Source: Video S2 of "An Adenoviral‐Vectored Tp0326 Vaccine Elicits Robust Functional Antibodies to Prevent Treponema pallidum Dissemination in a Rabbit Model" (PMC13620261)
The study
The authors immunise mice and New Zealand White rabbits with the Treponema pallidum outer membrane protein TP0326, as recombinant protein, as an extracellular-loop fusion, or delivered by a replication-defective adenovirus (rAd5-TP0326). Rabbits are then challenged in the back skin with T. pallidum (Nichols strain), and lesions are followed.

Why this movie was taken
The file label gives only "Video S2", and the text never cites it. It is most likely dark-field microscopy of skin-lesion exudate from a challenged rabbit, collected with saline-soaked swabs; the low-dose experiment (100 organisms per site) is likely. The treatment group (control, wild-type Ad5, or rAd5-TP0326 intranasal or intramuscular) is not stated. Single panel, no fluorescent marker: objects look bright on black because they scatter light. No clock, scale bar or label is visible in the two frames supplied; frame interval and magnification are unknown.
Question the movie was probably meant to answer: are treponemes present in the sample, do they move, and where are they relative to host cells?

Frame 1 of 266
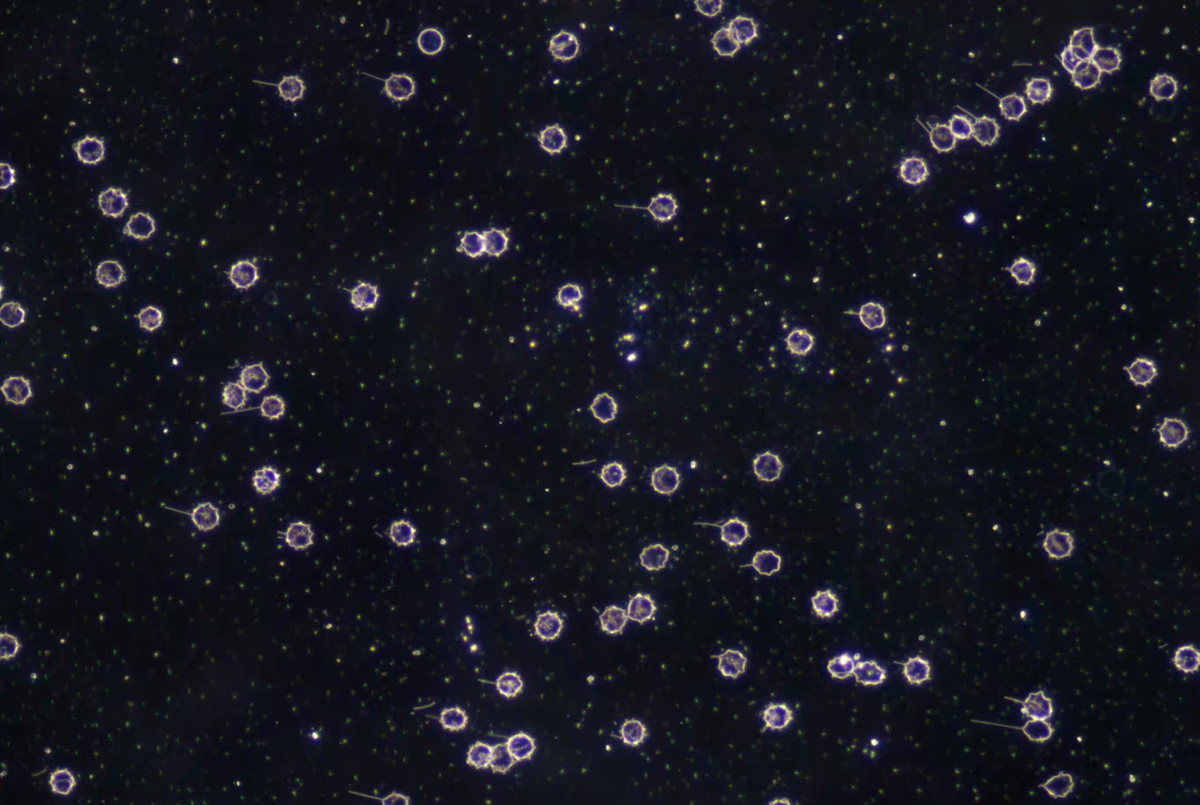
Rabbit red blood cells, probably carried into lesion exudate by swabbing, dominate this sample. Most have become echinocytes: their membranes have pushed out regular spicules, giving scalloped rims. Erythrocytes commonly crenate in saline or against glass as the outer membrane leaflet expands relative to the inner one, so this probably reflects preparation, not infection. One cell is still smooth, and a few very faint rings are probably ghosts that have lost haemoglobin. The dispersed specks may be lipid particles or cell debris.

Thin filaments project from many cells, and a few lie free nearby. The longer ones span about one to two cell diameters, which is plausible for *Treponema pallidum*, typically 6–15 µm long. Treponemes move by rotating flagella enclosed in the periplasm, and their outer membrane, where TP0326 (BamA) helps insert other proteins, is the vaccine's target. However, I cannot resolve helical coils here, and most filaments point the same way from their cells. A few of these cells are drawn to a point where the strand joins, so their membrane is under tension there. Flow could align attached bacteria like this, but red cells stuck to glass under shear are also known to pull out membrane tethers (PMC8228733).

Later frames can test this: independent rotation, flexing or travel would favour living treponemes, whereas passive trailing would favour tethers. One frame shows neither motility nor vaccine effect.

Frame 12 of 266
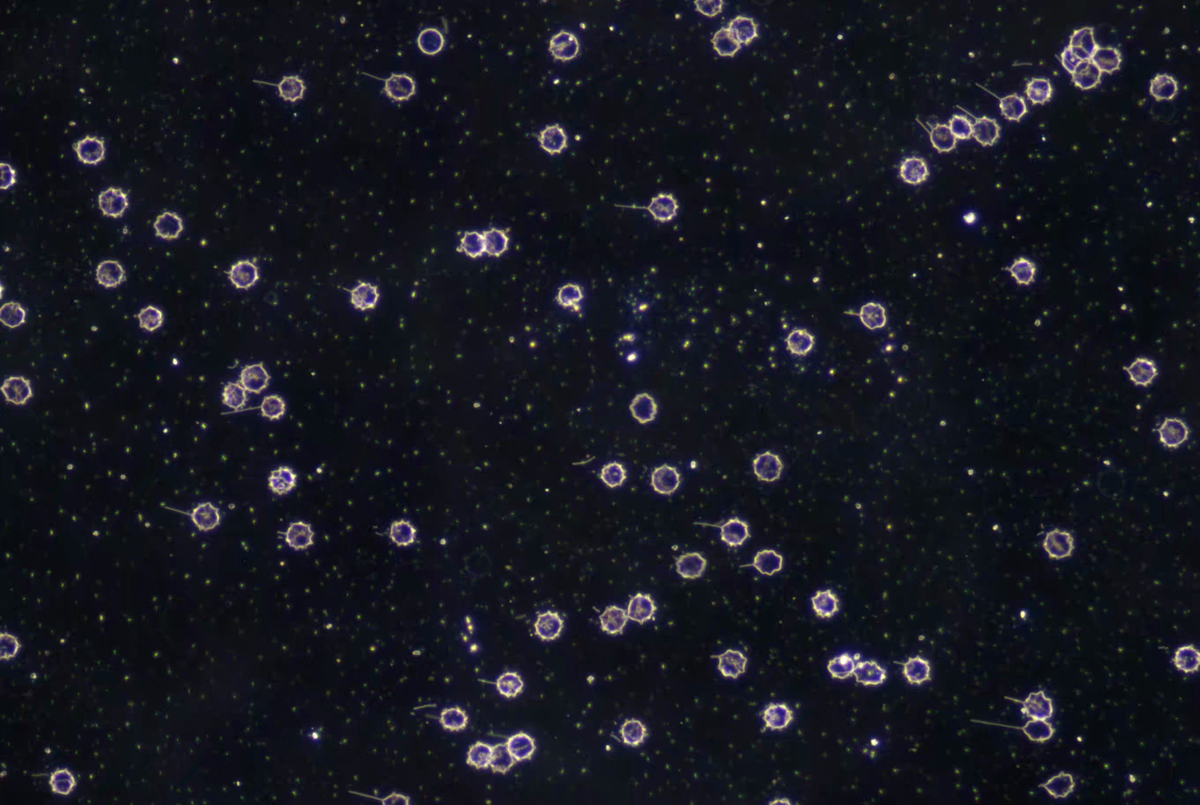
Fluid is carrying the unattached erythrocytes through a mostly stuck population. Four isolated crenated cells drift in the same direction, by about half to one and a half cell diameters, and the faster ones speed up together, as expected if flow is strengthening. Most neighbours stay put, probably adhering to the glass.

This flow refines my earlier test. The cell-borne filaments point upstream, so they are not simply trailing. They probably link each cell to an upstream anchor on the glass, either as membrane tethers pulled taut or as treponemes stuck at both ends.

The free filaments behave differently. Two lying beside stationary cells stay in place but change their curvature. Another has probably travelled downstream to the smooth erythrocyte, since a filament disappears upstream and a similar one appears there. Bending fits *T. pallidum*, whose periplasmic flagella flex the whole cell body, but flow or Brownian motion could bend a thin strand too. Movement against the current would be stronger evidence of motility.

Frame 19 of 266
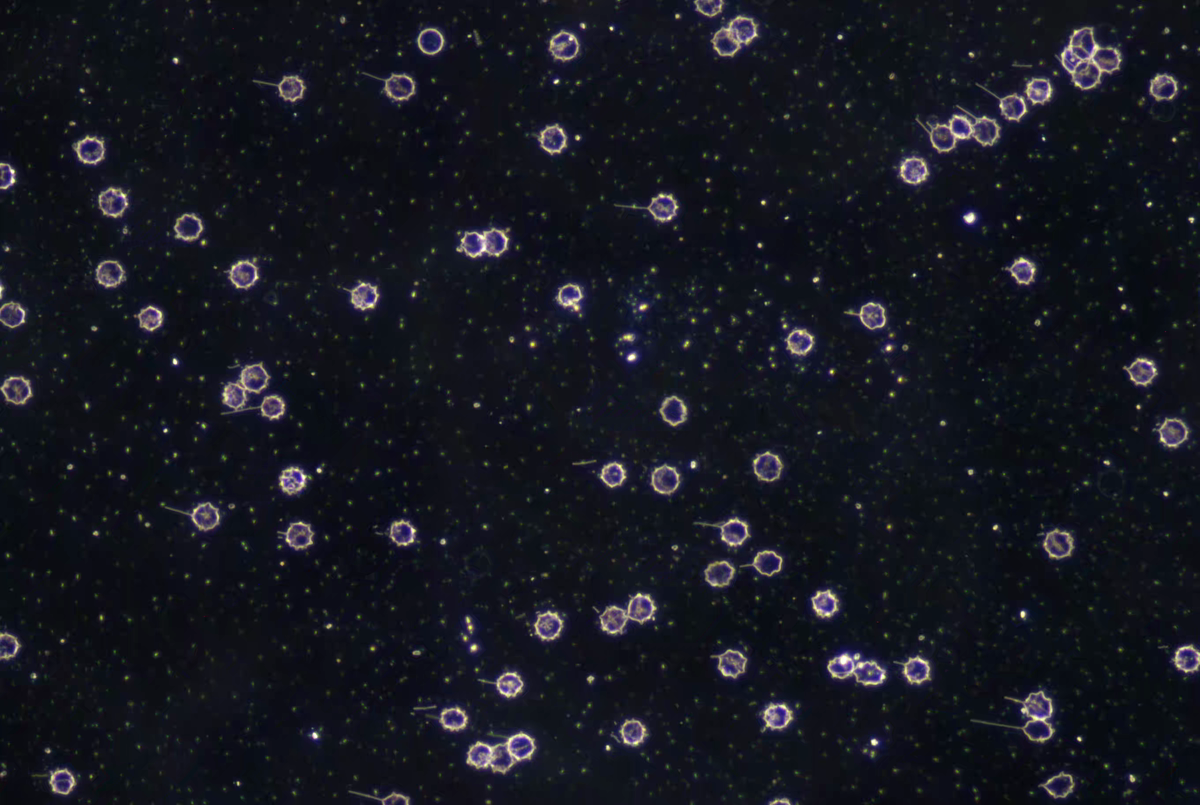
Flow still carries the same four unattached erythrocytes downstream, now at a roughly steady pace, by about a third to one cell diameter. Their unequal speeds could reflect different heights above the glass, where shear makes fluid near the surface slower, or intermittent adhesion. Their crenated outlines persist.

The free filament beside the smooth erythrocyte has probably moved past it: a similar but shorter one now lies about a cell diameter downstream. It has travelled about as far as the fastest erythrocytes and in much the same direction, so drift explains its movement without swimming. Tilting out of the focal plane could explain its shorter appearance.

Two filaments beside stationary erythrocytes remain in place while their curvature fluctuates; one is now nearly straight. Their persistence against flow suggests anchorage. Flagella-driven flexing by living *T. pallidum* remains possible, but thermal bending is not excluded. The cell-borne filaments keep their length and upstream direction, consistent with taut, anchored strands. I still see no clear upstream movement.

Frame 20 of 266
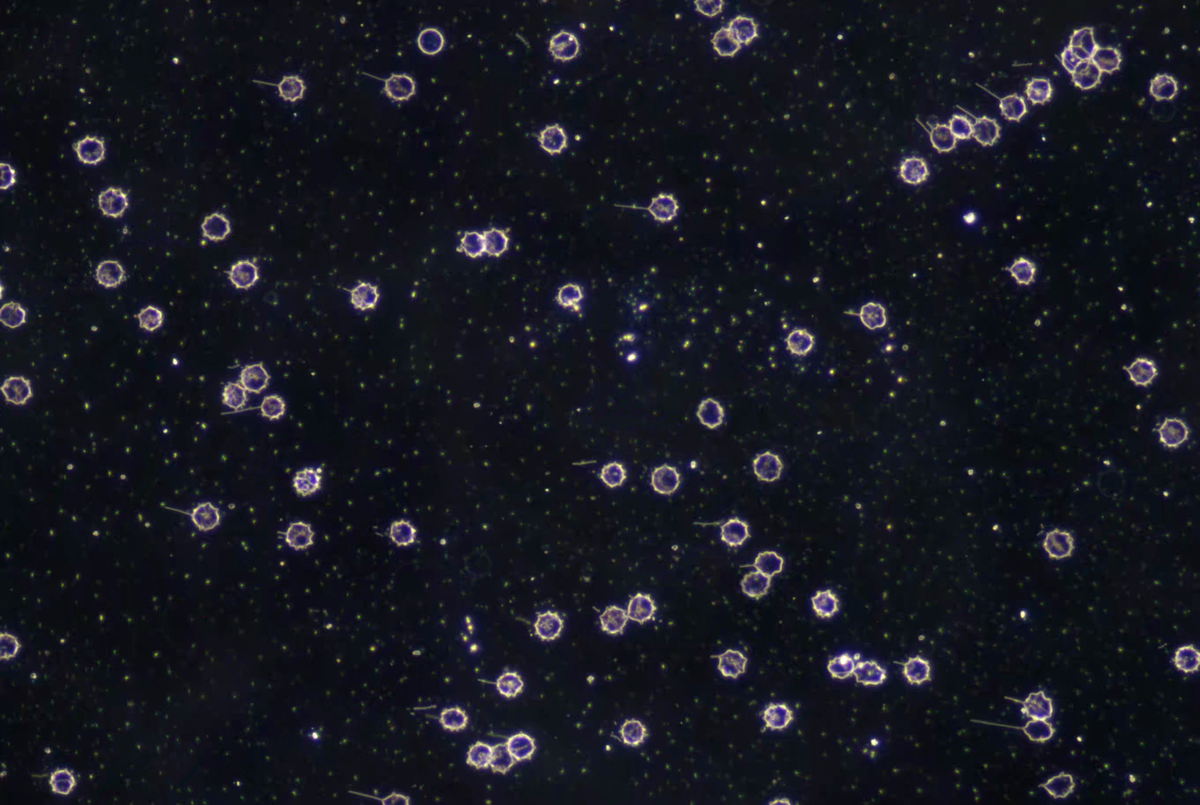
The recording probably loses a stretch of time here. All four loose erythrocytes leap ahead together in a single frame, by about half to one and a third diameters, which is eight or nine times their previous step. A real surge should also have lasted into later frames or smeared the moving cells, but they stay sharp and then resume nearly their old pace. The jump therefore says little about the flow itself.

During the missing time one loose cell has run into an erythrocyte held by an upstream filament. It has veered sideways, unlike the other drifting cells, and their crenated rims now touch. This is probably a collision rather than specific adhesion, although its first moments are not recorded. The held cell gives way by only a few hundredths of a diameter, so its attachment resists both flow and contact; it may also adhere to the glass.

The free filament near the smooth erythrocyte has moved about 1.7 diameters downstream in the same step, slightly farther than any erythrocyte, and now looks longer and bowed. Tumbling in shear, higher in the fluid, would explain both; swimming with the current cannot be excluded.

Beside a stationary erythrocyte, another filament changes its tilt without leaving. This suggests a strand pivoting about a fixed point, but does not distinguish *T. pallidum* motility from thermal or flow-driven movement. No filament advances upstream.

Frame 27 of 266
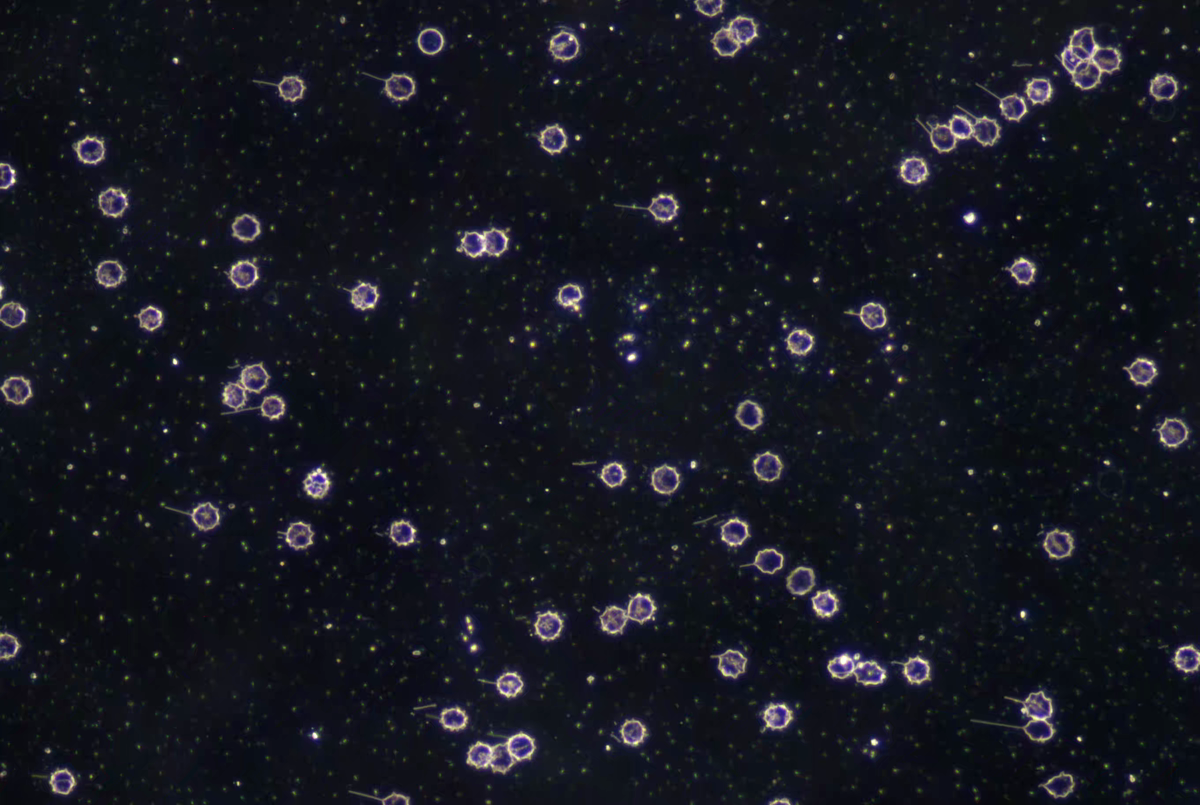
The erythrocyte collision proves transient, so the contact was too weak to resist flow. The loose cell slides around the downstream side of the filament-held cell, separates, and drifts almost to the next stationary cell, about one and a half diameters in all. The held cell and its strand stay in place. The other three loose cells advance by about a third to one and a third diameters, still all downstream.

Beside one stationary erythrocyte, a filament that seemed joined to the cell swings its downstream end clear while its upstream end stays put. This one, at least, is therefore probably anchored to the glass and not holding the cell, which does not move when they part. That weakens the tether explanation here and suits an attached *T. pallidum*, but flow or thermal motion could swing it too.

The free filament has probably drifted on to the next erythrocyte's rim, where a faint arc now appears. I still see no upstream swimming.

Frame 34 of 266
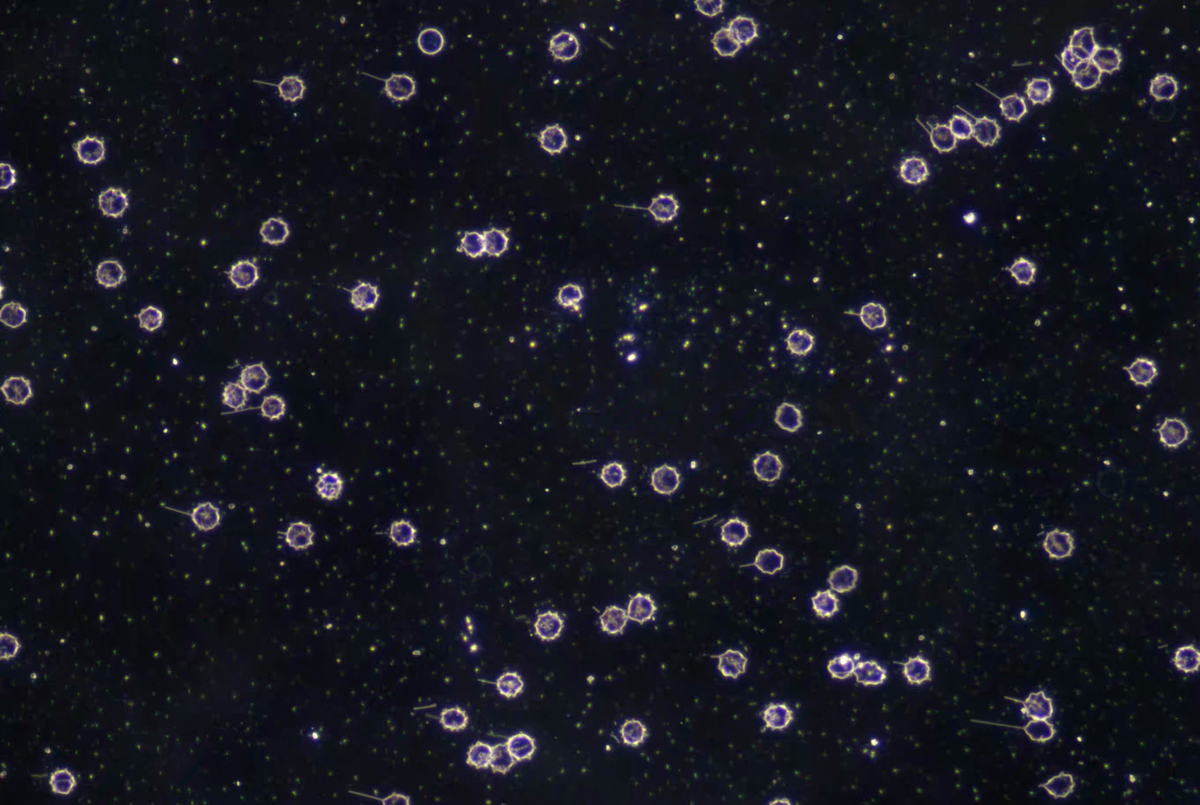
Flow keeps moving the same four loose erythrocytes, and a second encounter shows again how weakly these cells hold each other. The loose cell that slid past the filament-held erythrocyte earlier now meets the next stationary cell. It skirts that cell's side with their crenated rims touching, and still advances nearly one and a half diameters, about as far as the fastest loose cell that touches nothing. Contact therefore adds little drag, arguing against strong cell-to-cell adhesion; the stationary cell is more likely held by the glass. The slowest loose cell covers under half a diameter, perhaps because it keeps catching on the surface.

A free filament now lies downstream of the erythrocyte whose rim carried the faint arc, which supports the idea that the drifting filament reached that cell and then passed it. Its path still follows the current, so it could be a living *T. pallidum* or a passive strand. The anchored filaments largely hold position and upstream direction, and none visibly swims against the flow.

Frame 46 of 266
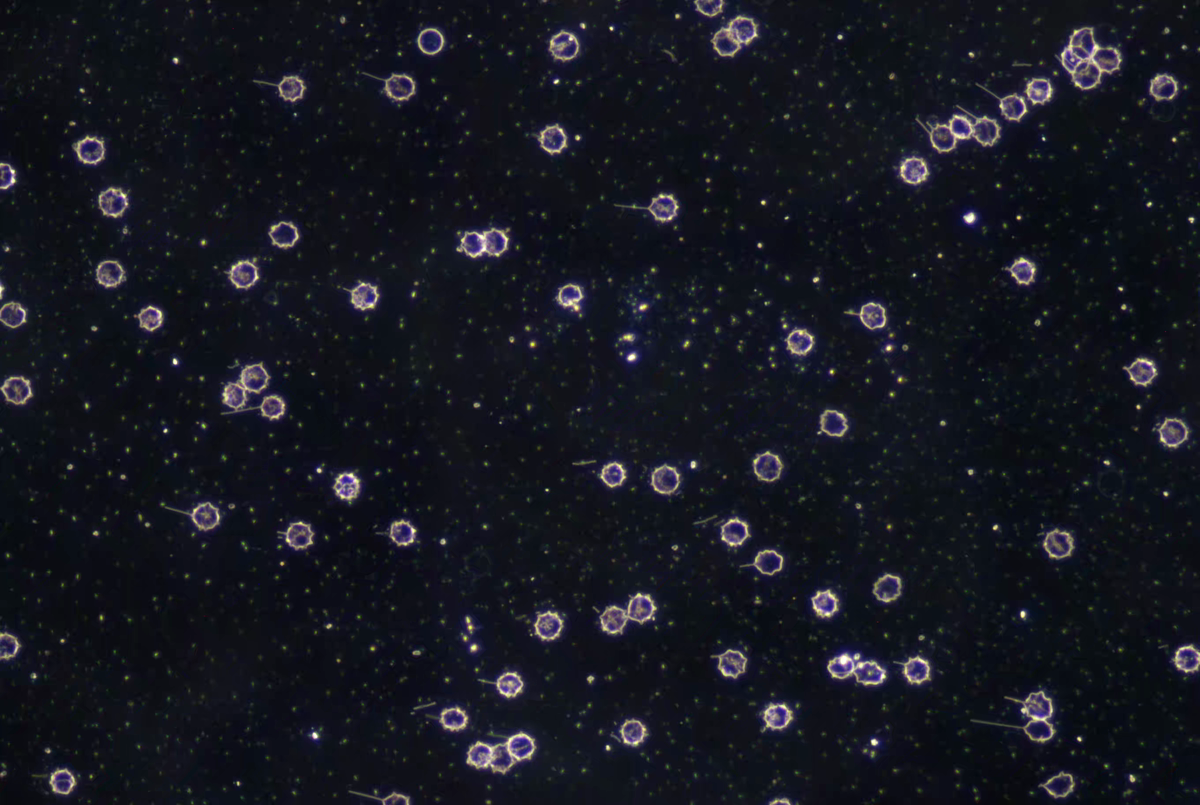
The flow drops in a step early in this interval and one loose erythrocyte stops altogether. The two fastest cells fall together by about a third near frame 38 and then run steadily somewhat below their old pace, although they are well apart and touch nothing, so a shared drop in flow explains this better than local adhesion. The third cell slows at the same moment, then comes to rest touching no other cell after only about a third of a diameter. Its membrane has probably caught on the glass once drag fell too low to keep it moving.

One of the fast cells has peeled away from the stationary cell it was skirting, which stays put, confirming that their contact was weak. Both fast cells still travel about 1.6 diameters, and the slowest covers just over half. The interior pattern of that cell changes as it advances, probably because it rolls along the glass.

The free filament travels more than two diameters downstream, farther than any erythrocyte, and becomes visibly curved. It probably rides in faster fluid farther from the glass, though a living *T. pallidum* could add some swimming. The anchored filaments keep their upstream direction with only slight tilting, and none advances upstream, so motility remains unproven.

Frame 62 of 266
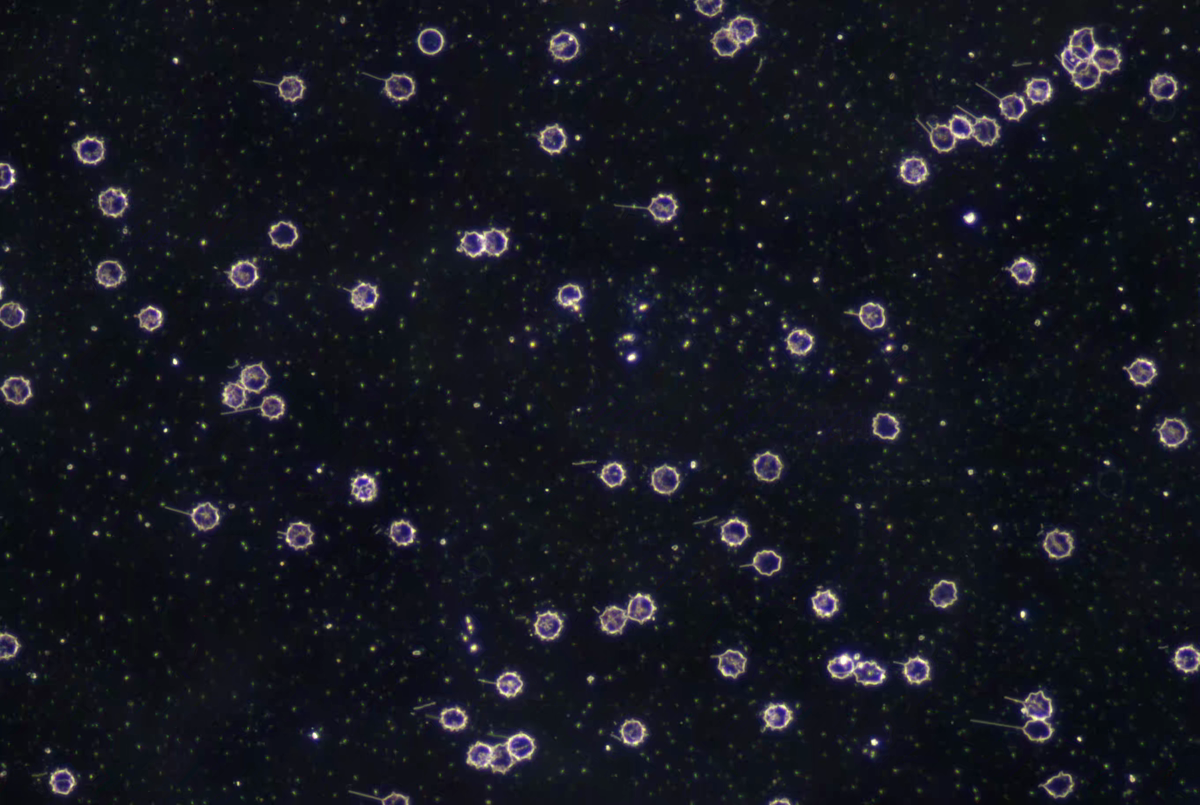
The flow weakens further, and some strand-held erythrocytes recoil. Two loose cells far from any neighbour slow together, ending at roughly half their starting speed, yet still cover nearly two diameters; the slowest cell slows too, over about 0.6 diameter. Their shared decline, without contact, fits fading bulk flow better than adhesion. The cell that stopped in the last interval stays at rest throughout, so the remaining drag cannot free it.

That also tests the strands. As drag falls, several strand-bearing cells shift upstream, the freest by nearly a tenth of a diameter, while strandless stationary cells stay put. In the clearest case the strand's upstream tip stays fixed and its visible part shortens by roughly a tenth. These cells are therefore held by something elastic. A stretched erythrocyte tether would behave this way, but so would an attached *T. pallidum* pulling on a membrane cone that relaxes. Other strand-bearing cells do not move, so adhesion to glass probably holds those.

The free filament travels about three diameters, beyond any erythrocyte, and turns steeply across the current beside a stationary pair. Shear tumbling in faster fluid could explain this, though added swimming remains possible. None advances upstream.

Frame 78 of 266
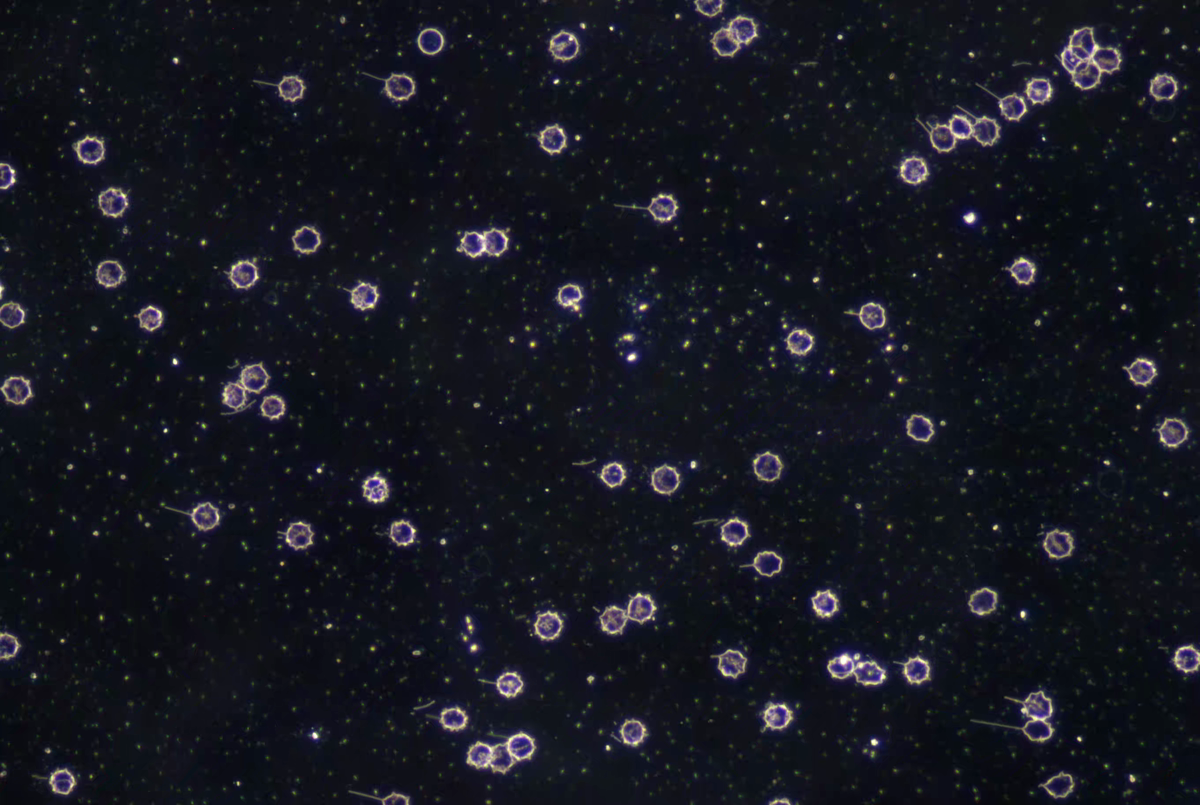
The flow stops fading and recovers, and a long strand parts from its erythrocyte. Two loose cells, far apart, creep most slowly early in the interval, then speed up together to about twice that pace, covering roughly 1.2 and 1.4 diameters. The cell that had been at rest stays motionless through the lull, then releases as the flow picks up and drifts nearly one diameter at about their speed. This supports intermittent adhesion: weak contact with the glass probably holds it until drag rises. The slowest cell advances under half a diameter.

Beside the stationary trio, a strand that ran straight into its neighbour's rim comes loose near the lowest flow. Its upstream end stays fixed while its free end lifts away and the whole strand bows. The erythrocyte stays put, so the strand was not holding it. The strand also keeps nearly its full length, about 1.4 diameters. A severed lipid tether would more likely have shrunk or beaded, so this favours a self-supporting filament such as *T. pallidum*. The bending itself may be elastic, thermal or flow-driven.

The free filament drifts about 1.75 diameters, slightly farther than any erythrocyte, and swings back along the current, as a passively tumbling rod would, although a living treponeme could do the same. No filament swims upstream.

